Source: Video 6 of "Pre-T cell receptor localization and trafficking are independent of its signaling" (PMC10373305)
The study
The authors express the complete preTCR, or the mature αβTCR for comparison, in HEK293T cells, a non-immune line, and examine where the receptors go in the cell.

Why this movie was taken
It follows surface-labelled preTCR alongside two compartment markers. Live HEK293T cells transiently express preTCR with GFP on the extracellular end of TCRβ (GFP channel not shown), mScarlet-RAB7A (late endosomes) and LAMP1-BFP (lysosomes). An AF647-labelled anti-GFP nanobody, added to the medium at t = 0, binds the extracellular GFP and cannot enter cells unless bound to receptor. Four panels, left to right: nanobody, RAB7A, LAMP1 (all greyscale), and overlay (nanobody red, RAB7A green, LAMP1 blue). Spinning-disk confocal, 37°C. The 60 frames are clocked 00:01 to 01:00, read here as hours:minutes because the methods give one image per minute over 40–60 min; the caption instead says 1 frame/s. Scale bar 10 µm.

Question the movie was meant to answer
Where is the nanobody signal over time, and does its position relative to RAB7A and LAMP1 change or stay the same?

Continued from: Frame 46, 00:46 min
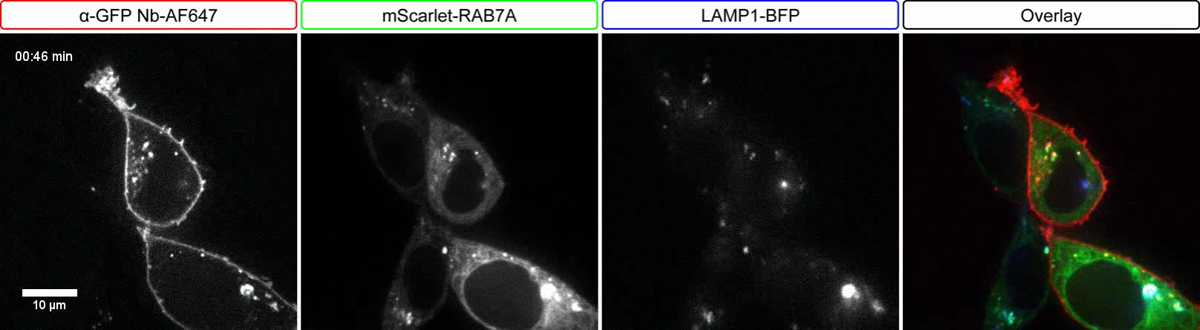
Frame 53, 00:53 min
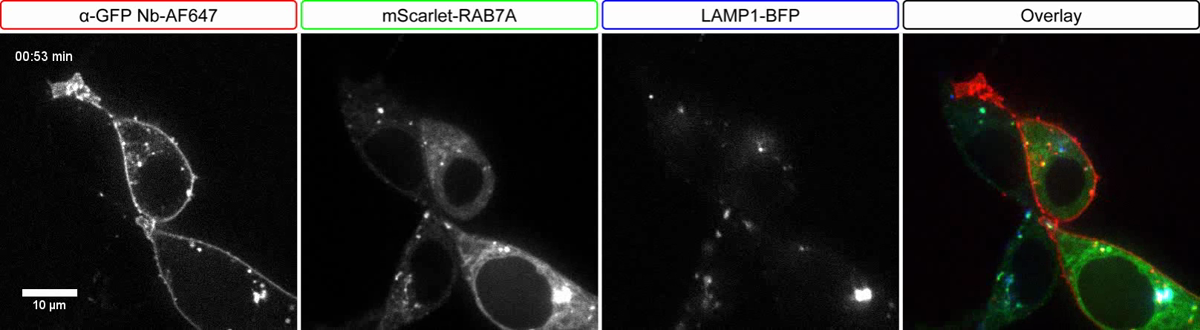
The oval cell has loaded at least one LAMP1-positive late compartment heavily with internalized preTCR, on the side of the nucleus away from the finer cluster. There, minute 46's hazy LAMP1 glow sharpens by minute 48 into a large body bright in nanobody, RAB7A and LAMP1, still present at minute 49 slightly farther up the nuclear edge. This favours refocusing over sudden delivery, and it means that blurred LAMP1 with little nanobody cannot be read as an empty organelle. By minute 51 the signals smear above the nucleus, and at minute 53 a haloed LAMP1 spot there shows little nanobody, so cargo loss cannot be inferred. The finer cluster thins by minutes 52 to 53, probably partly through focus.

The tapered neighbour keeps its three-channel body; by minute 53 nanobody occupies discrete clumps within or against the lobed RAB7A/LAMP1 signal, suggesting grouped organelles or uneven loading. Near its end facing the oval cell, a nanobody/RAB7A punctum with weak LAMP1 at minute 51 is followed by a body strong in all three at minute 52. This may be one endosome maturing, or a different organelle.

The unlabelled lower neighbour, although it has no visible rim, carries faint nanobody at about half of its LAMP1 puncta at minutes 46 to 50, well below the labelled cells. The upper neighbour's equally bright markers have almost none, so this is probably slight receptor expression or fluid uptake, not bleed-through. Both labelled rims persist.

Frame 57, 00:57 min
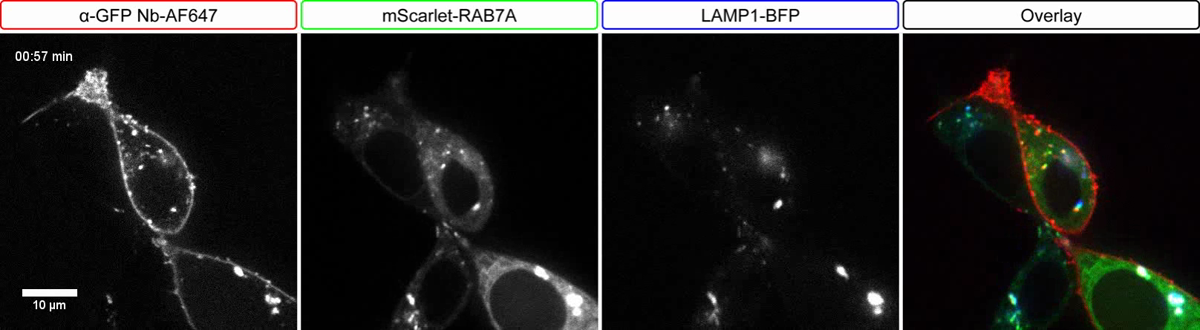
The tapered neighbour holds internalized preTCR in another LAMP1-positive late compartment, apart from the large body beside its nucleus. Beneath its upper membrane, cargo puncta that were RAB7A-positive but LAMP1-poor at minute 53 are followed at minute 54 by one with a clear LAMP1 spot, at minutes 55 and 56 by a bright three-channel body, and at minute 57 by one still bright in all three. Maturation or lysosome fusion fits, but LAMP1 also sharpens in the unlabelled lower neighbour, so focus may contribute. The large body beside its nucleus keeps its cargo.

In the oval cell, a LAMP1 spot at the nuclear edge carries little nanobody at minutes 55 to 56. At minute 57 an elongated body farther down has nanobody and RAB7A at one end and LAMP1 at the other, suggesting docked organelles, separate domains or movement between exposures. Cargo puncta toward the side membrane remain RAB7A-positive and LAMP1-poor.

Faint nanobody is again visible at the unlabelled lower neighbour's RAB7A/LAMP1 bodies. The upper neighbour's similarly bright organelles carry almost none, so low receptor expression or slight fluid uptake in the lower cell is likelier than bleed-through. Both labelled rims persist.

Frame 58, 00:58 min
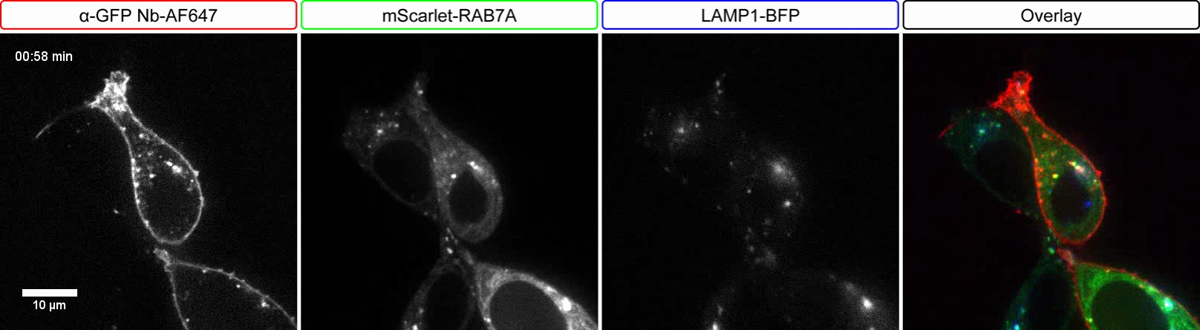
The oval cell's internalized preTCR now stands out in late endosomes along the upper nuclear edge. Where there was mostly hazy LAMP1 and one small cargo punctum a minute ago, a row of bodies is bright in nanobody and RAB7A, with weaker, diffuse LAMP1. Clustering or fusion could build this, but LAMP1 and nanobody blur or fade at the tapered neighbour's bodies in the same minute, so focus probably contributes and neither delivery there nor loss here can be inferred.

At the nuclear edge farther down, a LAMP1 spot remains near the site of minute 57's elongated body, but its nanobody/RAB7A end is gone. This favours two briefly apposed organelles over one with separate domains, although part may simply have left the plane.

RAB7A and LAMP1 spots now appear within the oval cell's receptor-rich protrusion, so it contains organelles, but surrounding labelled membrane prevents assigning cargo to them. Both rims persist.

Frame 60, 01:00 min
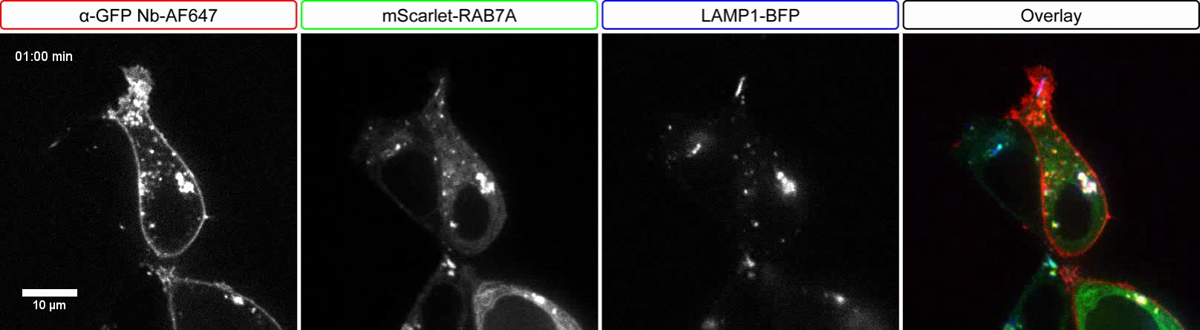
By the end of the hour, the oval cell holds roughly two-fifths of its visible punctate preTCR on LAMP1-positive late compartments, mainly a lobed cluster beside the nucleus. Minute 58's row sharpens at minute 59 into bodies bright in all three channels, which pack together by minute 60. Clustering or fusion fits, but the haze resolving into distinct LAMP1 bodies means that minute 58's weak LAMP1 was largely defocus. The tapered neighbour's cargo-bearing bodies likewise regain LAMP1 at minute 59. The unlabelled upper neighbour's RAB7A/LAMP1 bodies still carry almost no nanobody, with only one faint punctum beside them, so this is not general bleed-through.

A LAMP1 tubule in the oval cell's protrusion lengthens from about 1.7 to 3.9 µm between minutes 59 and 60, probably a tubular lysosome along microtubules, unless more of it enters the plane; cargo there remains unassignable.

Overall, nanobody's position changes: from the surface to small puncta, then RAB7A endosomes, and increasingly LAMP1 compartments. Trafficking remains incomplete, because LAMP1-poor puncta and both rims persist. Overlap shows delivery, not degradation.

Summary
HEK293T cells internalize surface preTCR without T cell-specific machinery and send part of it along the late endocytic route. The nanobody reports GFP-tagged TCRβ that reached the surface, not whether the complex stays intact.

At minute 1, labelled receptor outlined the oval cell and its tapered neighbour, whose interiors were nearly dark. Cytoplasmic puncta were clear by minutes 4–5, and from about minute 6 roughly two-fifths of the oval cell's punctate nanobody overlapped RAB7A, about four times chance, consistent with endosome maturation or fusion. Its LAMP1 overlap stayed close to chance until minute 30 (about 13% against 6%), apart from single examples at minutes 20–23, then averaged 25–37% over minutes 31–50 whenever these organelles were in focus. The tapered neighbour showed one clear case at minute 18 and cargo in large LAMP1 bodies beside its nucleus from minute 26, with half or more of its puncta on LAMP1 after minute 40. LAMP1-poor puncta and both surface rims persisted. The unlabelled upper neighbour stayed almost free of nanobody, and the lower one gained only faint signal in its late organelles, which favours mainly receptor-bound entry. These times assume a minute clock; focus drift limits measurement of delivery rates.

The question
The nanobody's position relative to both markers changes. It begins at the plasma membrane, largely separate from RAB7A and LAMP1 (minute 1), then enters small puncta (minutes 4–5). It next overlaps RAB7A while LAMP1 overlap remains limited (minutes 6–13), and some later shares compartments with both markers (minutes 18 and 26–32 in the tapered neighbour; 20, 31–42, 48 and 59–60 in the oval cell). Surface and LAMP1-poor pools remain at the end.

The movie answers this clearly for the overall direction, but only partly for timing and extent. Focus shifts hide and reveal LAMP1 bodies, individual vesicles cannot be followed between images, and only two labelled cells are well seen. In the paper's matched αβTCR movie, nanobody also meets RAB7A but its LAMP1 overlap stays low, mostly near chance; with one field each and dimmer LAMP1 there, this only suggests a receptor difference. Recycling and degradation are not tested.

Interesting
1. The surface rims outlast an hour of uptake. They brighten by roughly a third, peaking between minutes 16 and 30, then fall by about a fifth. Continued nanobody binding fits the rise; internalization, bleaching or focus could cause the decline, while recycling, newly delivered receptor or a slowly internalized pool could sustain the rest. Persistence is certain; its cause is not. A brief nanobody pulse, washout and surface quenching, with and without blocked secretion, would separate these.

2. LAMP1 bodies load unevenly: at minute 41, neighbouring in-focus bodies differ clearly in nanobody. This could reflect late endosomes versus mature lysosomes, or limited fusion. I am moderately confident, since blur explains some cargo-poor bodies but not this pair. Rapid 3D imaging with cathepsin and pH reporters could test it.

3. A hollow, receptor-rich ring about 4 µm wide beside the tapered neighbour (minute 25) collapses onto it by minute 27, as hollow nanobody/RAB7A-edged compartments appear beneath and remain visible to minute 29. This may be macropinocytosis, a second entry route. Confidence is low because closure was not seen. Fluorescent dextran, volume imaging and the inhibitor EIPA, followed by genetic perturbation, could test it.

